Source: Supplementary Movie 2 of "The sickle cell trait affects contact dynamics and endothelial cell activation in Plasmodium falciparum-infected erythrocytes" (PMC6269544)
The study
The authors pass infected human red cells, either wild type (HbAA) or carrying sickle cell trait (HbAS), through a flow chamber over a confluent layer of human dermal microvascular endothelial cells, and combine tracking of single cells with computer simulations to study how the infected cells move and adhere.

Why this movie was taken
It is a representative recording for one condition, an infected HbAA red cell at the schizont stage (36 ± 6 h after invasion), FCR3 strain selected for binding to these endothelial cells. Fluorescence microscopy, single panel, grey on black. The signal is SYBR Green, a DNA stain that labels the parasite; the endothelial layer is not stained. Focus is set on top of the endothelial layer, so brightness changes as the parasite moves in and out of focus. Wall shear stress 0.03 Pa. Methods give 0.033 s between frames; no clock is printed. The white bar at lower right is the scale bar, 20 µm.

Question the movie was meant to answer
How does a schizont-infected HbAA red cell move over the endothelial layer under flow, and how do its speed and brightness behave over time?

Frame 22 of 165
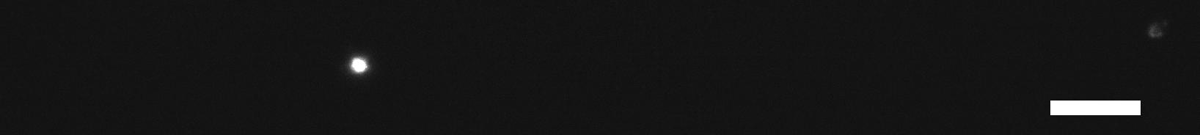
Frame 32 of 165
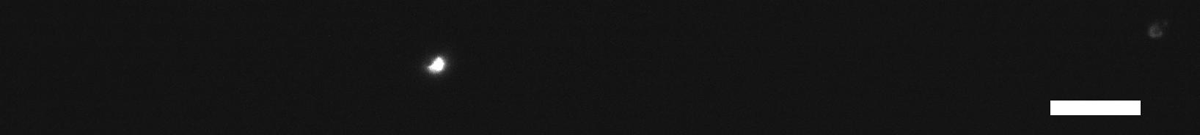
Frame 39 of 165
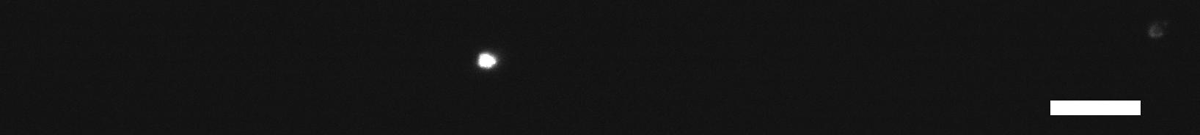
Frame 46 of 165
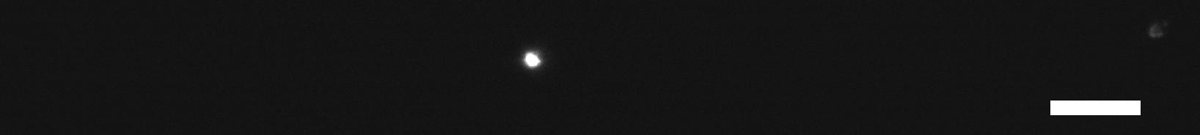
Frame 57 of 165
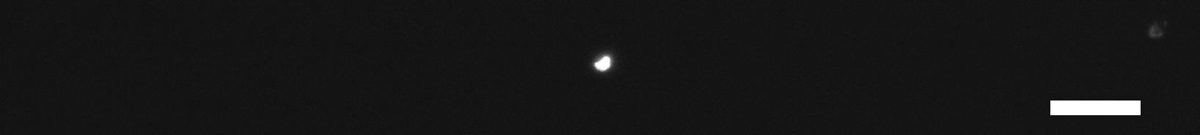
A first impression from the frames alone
Turn time stays almost fixed while travel per turn falls by about a quarter, so rotation approaches no-slip rolling. Seen (notes): gap crossings near frames 3, 27, 51, 77, 102, 128 and 153 give turns of 24–26 frames, while travel per turn falls from about 40 to 30 µm. Established: for a free sphere near a flat wall, lubrication theory gives a surface-to-travel speed ratio of at most about 0.57, even near contact. Inference: with an assumed circumference of 22–25 µm, the ratio here rises from about 0.55–0.62 to 0.73–0.83. The first turn therefore fits a nearly free cell, while the last shows more grip than a free sphere should have. Friction or short-lived PfEMP1 contacts may be converting sliding into rolling without any arrest. A simple drop in flow should slow turning and travel together. This ratio could reveal weak adhesion that speed alone hides. The assumed cell size and roundness are the main weaknesses.

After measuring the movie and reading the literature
Infected cell slows forward more than it spins
In one of five recorded malaria-infected red cells, forward speed fell by about a fifth while spin fell by only about a tenth, but with a realistic cell size the cell still slips a great deal and no grip on the vessel wall is shown.

The tests that would decide this could not be run: the radius of this cell, a non-adhesive surface, receptor blocking, and flow during the slowing.

A schizont turns as it moves over the endothelium, and a gap in its DNA stain works as a clock hand. The gap crosses right to left on the focused lower face and returns faintly on the upper face, so each cycle is one full turn.

Seen, in 1 of 5 schizont recordings: matching whole images, travel per turn falls from about 40 to 32-34 µm while turn time lengthens from 23-24 to 26 frames. Spin changes about a third as fast as speed on log axes (slope 0.32-0.36), under three clippings and two definitions of cell centre. But turn time is not fixed, the decline ends by turn three, and the last '30 µm' turn coincides with defocus and poor matching.

The interpretation rests on cell size. The first reader assumed a 22-25 µm circumference. The paper's 114 µm3 near-sphere gives 3.0 µm radius and 19 µm circumference; a different schizont in phase contrast has an edge radius of roughly 2.6-2.9 µm, with an outer dark ring at 3.1-3.7. At 3.0 µm the ratio rises from 0.46 to 0.55-0.59, reaching about the free-sphere limit of 0.57 (recalled theory). Grip beyond a free sphere is not shown, though 3.5 µm would leave it possible.

The other schizonts, 0 of 4, do not repeat the fall: about 51 µm per turn (Movies 6, 10), 53 (Movie 4, weak) and 46 (Movie 12), or 0.36-0.41 of no-slip at 3 µm. Among these four, slower does not mean less travel per turn; the fastest, Movie 12, travels least. That speaks against a general link between slowing and grip. The one simulated schizont advances about 98 pixels per half turn at a diameter near 65 pixels, close to pure rolling (estimated from its outline).

Untested cause: the simplest account is a near-sphere turned by shear settling closer to an uneven surface. It is imperfect, because near contact the theory would slow spin and travel together. Weak PfEMP1 contacts remain possible. A pure flow drop fits poorly, but flow cannot be checked during frames 4-60.

The paper plots speed and brightness for this cell (Fig. 1d; Supp. Fig. 5) and dwell per angle (Fig. 7c). I found no rolling/slip ratio; Fig. 2 and Supp. Figs 4 and 6 were read only as text. The ratio itself is established in HL-60 cells. New is only its use on infected cells over endothelium.

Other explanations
1. Weak short-lived PfEMP1 contacts convert sliding to rolling (about 25%, untested). For: slope about 0.35; strain selected for binding; the slowest of five cells also has the least travel per turn (32-41 µm). Against: 0 of 4 other schizonts show the change; among those four, slower does not mean less travel per turn (Movie 10, about 62 µm/s, 50.5 µm; Movie 12, about 90 µm/s, 46 µm); ratio is at or near the free limit at r = 3 µm; no arrest seen.
2. Flow drop alone (about 5%). Predicts slope 1 at fixed gap; 0.32-0.36 found. A blurred free cell moves at 166 then 171 µm/s in frames 98-121; the later 149 µm/s fit is contaminated by the other objects and the frame edge. Flow in frames 4-60 cannot be tested.
3. Tracking, saturation or gap-reading artefact (about 5%). Against: three clip levels and two centres agree. It does apply to the last turn.
4. Surface relief or non-round shape changing the effective radius (about 5% alone): not excluded; the endothelium is unstained.

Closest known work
Nearest opened: PMC5349612, rotation tracking of HL-60 cells on P-selectin. Same measure, r dθ/dx: about 1 means traction, 0.5 or less transient detachment. Differs in cell, receptor and uniform coated surface, and it separates bound from detached states. What is left as new: this measure applied to Plasmodium-infected cells on living endothelium, with a partial spin/speed decoupling in one cell.
PMC3665641 (opened by keyword): infected red cells on CD36 modelled as a 4 µm rolling sphere with bonds; passages returned contain no measured spin or slip. A 4 µm radius would raise all ratios by a third.
PMC7066226 (abstract only): tracked infected cells rolling on CD36; no rotation in the text returned.
PMC6269544 (source, opened): speed, brightness, dwell per angle; no slip ratio found.
Free-sphere limit (Goldman, Cox and Brenner) is from memory. Dasanna simulations cited by the source were not found.

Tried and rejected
Brightness minima as turn clock gave irregular 22-30-frame turns, so whole-image self-similarity was used. First tracking of Movies 10 and 4 failed and was replaced by anchored tracking. Start frames after about 115 in Movie 2 gave low self-match and were not relied on. Movie 4 gave a clear lag in only 24 windows. Movie 12's 15.5-frame period was taken as one turn from its ring/crescent sequence, less securely than the others. 'Slower cells travel less per turn' was rejected as a rule: it fails among the other four schizonts. Steady flow could be checked only in frames 98-121.

